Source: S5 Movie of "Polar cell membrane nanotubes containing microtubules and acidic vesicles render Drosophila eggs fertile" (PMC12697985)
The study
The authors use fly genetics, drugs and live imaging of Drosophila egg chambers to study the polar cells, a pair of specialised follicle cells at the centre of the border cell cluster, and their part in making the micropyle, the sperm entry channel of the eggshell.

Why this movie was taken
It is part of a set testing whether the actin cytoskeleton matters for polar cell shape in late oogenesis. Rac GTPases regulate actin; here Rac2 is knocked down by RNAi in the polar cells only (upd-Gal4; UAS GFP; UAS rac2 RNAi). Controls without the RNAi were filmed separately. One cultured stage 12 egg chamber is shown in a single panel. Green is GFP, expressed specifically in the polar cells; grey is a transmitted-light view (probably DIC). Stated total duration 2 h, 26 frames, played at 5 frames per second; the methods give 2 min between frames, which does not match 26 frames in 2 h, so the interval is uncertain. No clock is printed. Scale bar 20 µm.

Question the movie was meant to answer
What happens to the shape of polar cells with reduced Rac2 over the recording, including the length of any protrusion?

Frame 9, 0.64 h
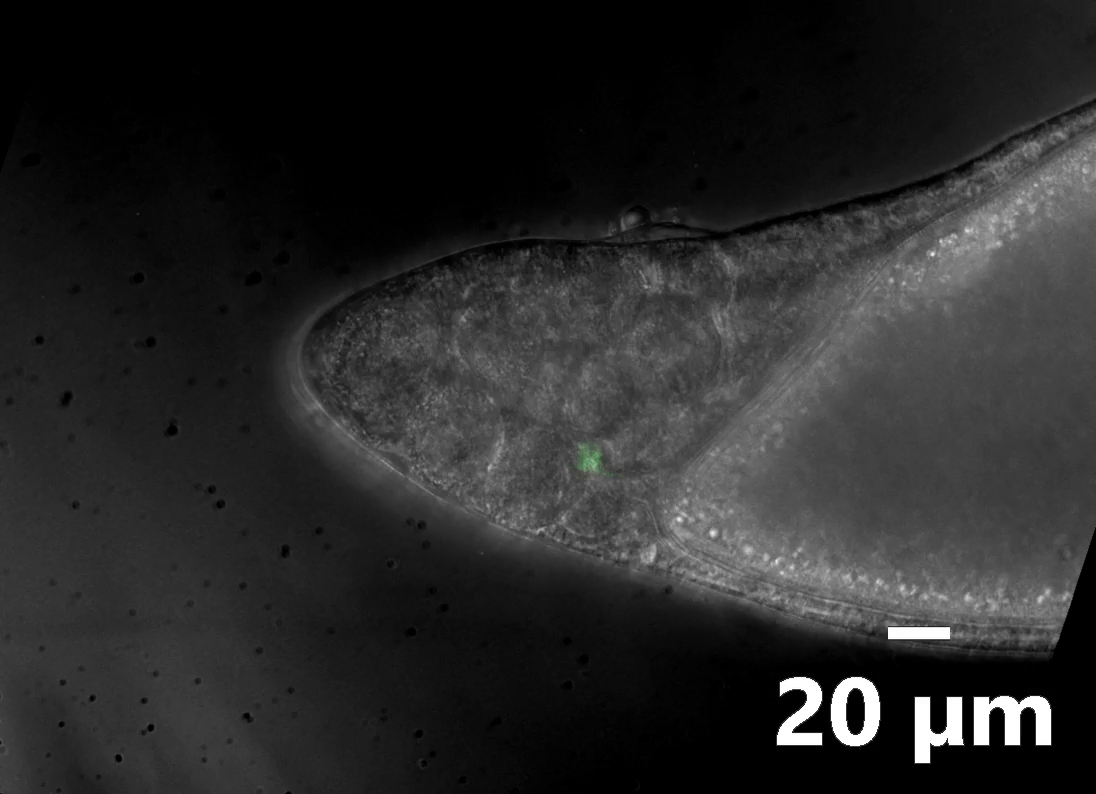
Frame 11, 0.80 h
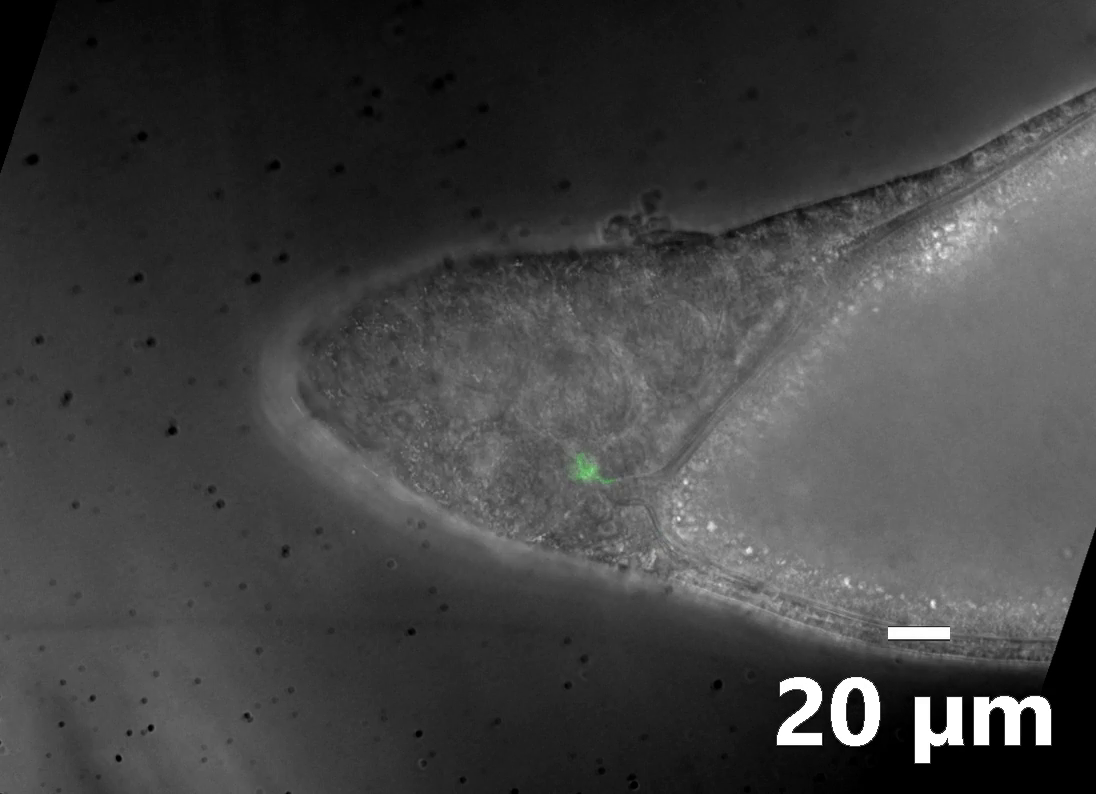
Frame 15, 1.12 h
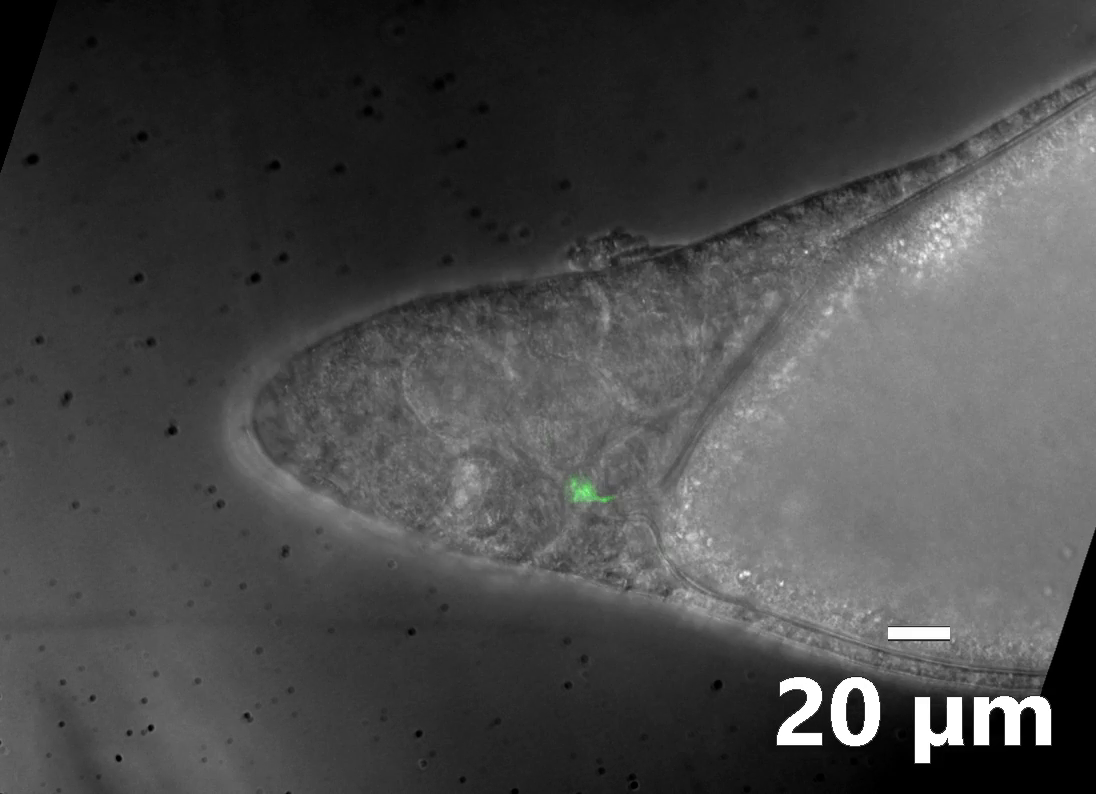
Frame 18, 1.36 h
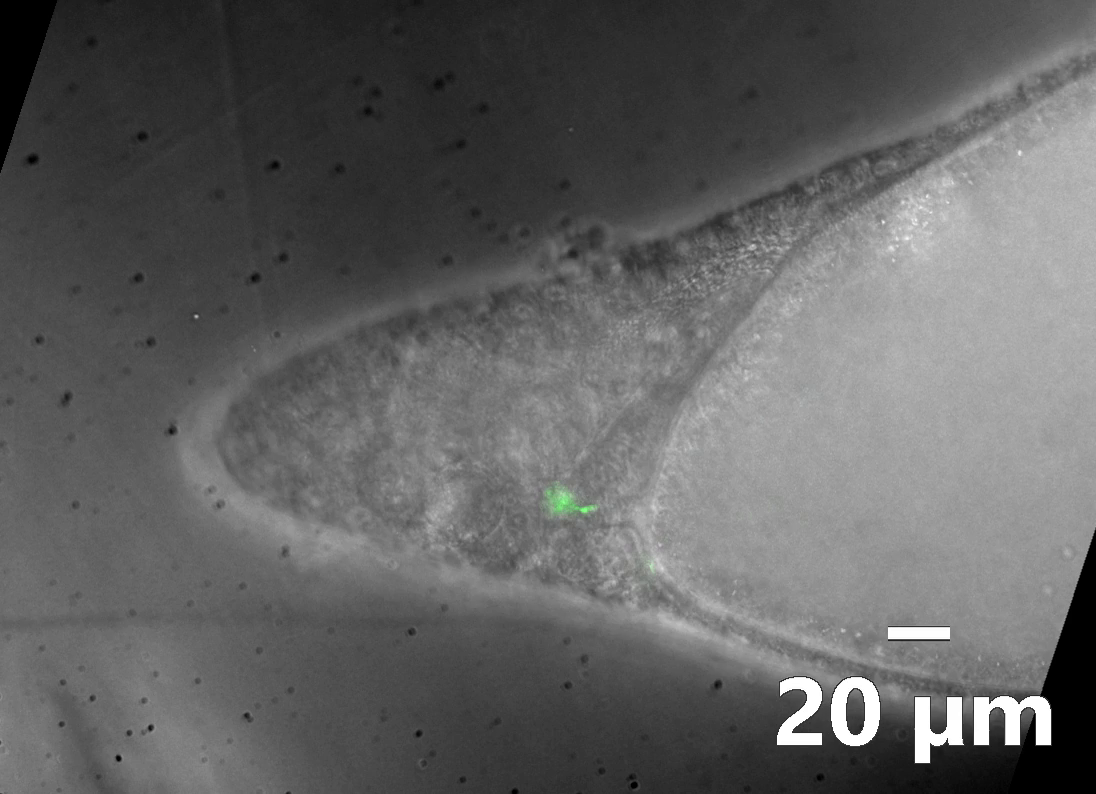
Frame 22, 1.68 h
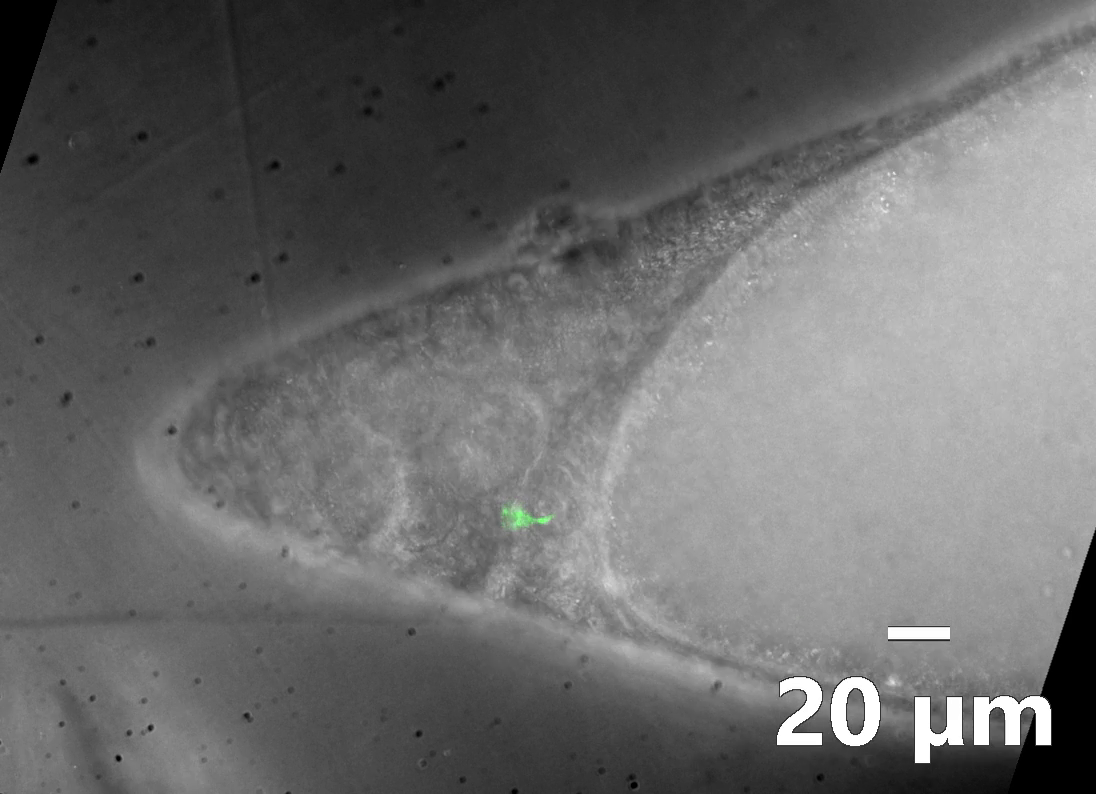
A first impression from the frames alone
The process lengthens while its tip keeps a nearly constant distance from the oocyte, as if the body is drawn away from an anchored tip. By the notes' measurements the process grows from about 5 to 8-8.5 µm, yet the gap from bright tip to oocyte changes little (about 15, 15, 16, then 14 µm). Most of the added length is therefore not matched by tip advance; the body seems to end slightly farther from the oocyte. The nurse-cell tip also moves farther than the oocyte front over the movie (my rough estimate is 75 versus 45 µm), so tissue strain could tow the body. Inference: the process may lengthen partly by retrograde extension from a tip held in the forming micropyle, which would need little Rac-driven protrusion in the polar cells. The difference is only a few µm, close to measurement error, and the reference point on the oocyte front changes as it rounds.

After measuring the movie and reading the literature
Polar cell process may lengthen backwards
In 2 of the 4 fly egg chamber movies where it could be measured, both controls, the thin process that helps make the sperm entry channel lengthened while its cell body moved away from the egg and its tip did not advance; the Rac2-depleted movie gave a mixed result, a Rac1-inhibited one did not agree, and the cause is untested.

As the fly oocyte takes up nurse cell contents, the two polar cells at its front put out a thin process that later keeps the sperm channel open. In the figures and passages I opened, the paper measures only its length and describes growth toward the oocyte. The first reader asked whether the tip moves forward or the body is drawn back from an anchored tip.

The decisive tests, 3D tracking against a shell marker and recoil after cutting, are absent and could not be run. Two of the paper's perturbations speak against a simple anchor and tow: with zpg RNAi contact with the micropyle is lost yet long processes form, and nocodazole nearly abolishes the process.

In the Rac2 RNAi movie the process lengthens from about 10 to 13 µm. The steady gap is only partly there. Against a fold beside the process, in frames 11-17, the tip stays within about 1-2 µm while the body recedes about 2 µm. The bright ridge shows no recession in the same frames. Focus shifts at frames 17-18, and afterwards both tip and body come nearer the front. The claim for frames 8-26 is not upheld.

Four movies could be measured. In 2 of 4, both controls, the backward geometry appears. In S3 the tip stays 14.2 µm from the vitelline line (0.011±0.058 µm per frame) as the body recedes at 0.42±0.07 and the process grows at 0.41±0.05; template tracking agrees. In S10 the body recedes at 0.40-0.44 and the tip does not advance. Counter-evidence: an edge detector on S3 gave tip approach and no recession, and the S3 line was scattered in its first frames. S4, with dominant-negative Rac1, shows tip approach and flat body distance over frames 14-26, though its dim tip is the least reliable. The main movie is mixed. This is too few to claim a Rac effect.

What is seen is geometry in single planes. What is untested is cause. A line joins tip to shell in DIC in several movies, but that does not show attachment, and S3 patch tracking did not establish that tissue tows the body. Tilt, centroid shift and an unlabelled thin tip remain possible.

Retrograde extension is known in zebrafish axons and worm dendrites. Four searches found no report for polar cells. If real, this would be a new case of a known kind, worth a 3D repeat rather than a conclusion.

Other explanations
(1) Tip advances, body keeps its distance. For: S4 f14-26, the paper's nocodazole and zpg results, and the S3 edge measure. Main f18-26 shows tip advance, but there the body also nears the front. Against: S3 line and S10 fold tracking. About 40% for the main movie. (2) Focus and projection: a tilted process coming into plane, the f17-18 focus jump, a front that rounds. For: the one-frame 2.9 µm drop and disagreement between landmarks. Against: S3 f20-26, where the line is sharp and two trackings agree. About 40% that this leaves no mode assignable in the main movie. (3) Body rounding or tapering moves the centroid without true motion; centroid shift and growth are both about 2.5-5 µm, so it could contribute. Base-to-line also rises in S3 (0.989±0.219) but the base call is noisy. (4) Dim distal tip: visible GFP may end before the real tip. The tip call moved about 1-6 px between thresholds 15 and 30 in main from f10 on, and far more in S4 (over 20 px in several frames), so S4 is the weakest measured movie. (5) A Rac effect (controls backward, Rac-disrupted forward): 2 controls, 1 Rac1 movie, 1 mixed Rac2 movie; cannot be told from focus or stage.

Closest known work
Nearest opened: PMC5561127 (passages): zebrafish olfactory axons lengthen because cell bodies move away from tips attached to the brain, passively, with material added; it has 3D tracking and ablations, absent here, and found axon attachment is not needed for body movement. PMC6400498 (passages): C. elegans amphid dendrites, attached tips and bodies moving away (citing Heiman and Shaham 2009). PMC12697985 (source, passages): same process, length only, described as extending toward the oocyte. PMC10112906 (passages): centripetal migration; nothing on polar cell process mechanics in what was returned. PMC3898071 (search abstract only): renal tubule tip cells as anchors. Left as new: only the possible backward geometry in polar cells, in 2 of 4 measurable movies; the mode itself is known.

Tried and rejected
Whole-movie bright-band and edge detection of the oocyte front: not relied on because it jumps several µm between optical planes in main and S3; its contrary values are reported above. Lab-frame displacement: the whole chamber shifts. Dim frames (main 9; S10 8, 11, 14) are not read as retraction; only S10 f14 lay inside the fitted windows and was left out. Base detection by thickness: noisy. DIC patch tracking in S3 does not establish tissue towing: above the process patches moved -56 to -60 px near the tip, -57 to -63 px near the vitelline line and -59 to -67 px beside the body, nearly overlapping; below it the gradient was reversed (about -51 versus -42 to -47 px); most correlations were 0.3-0.6. S2 and S8: front not readable.

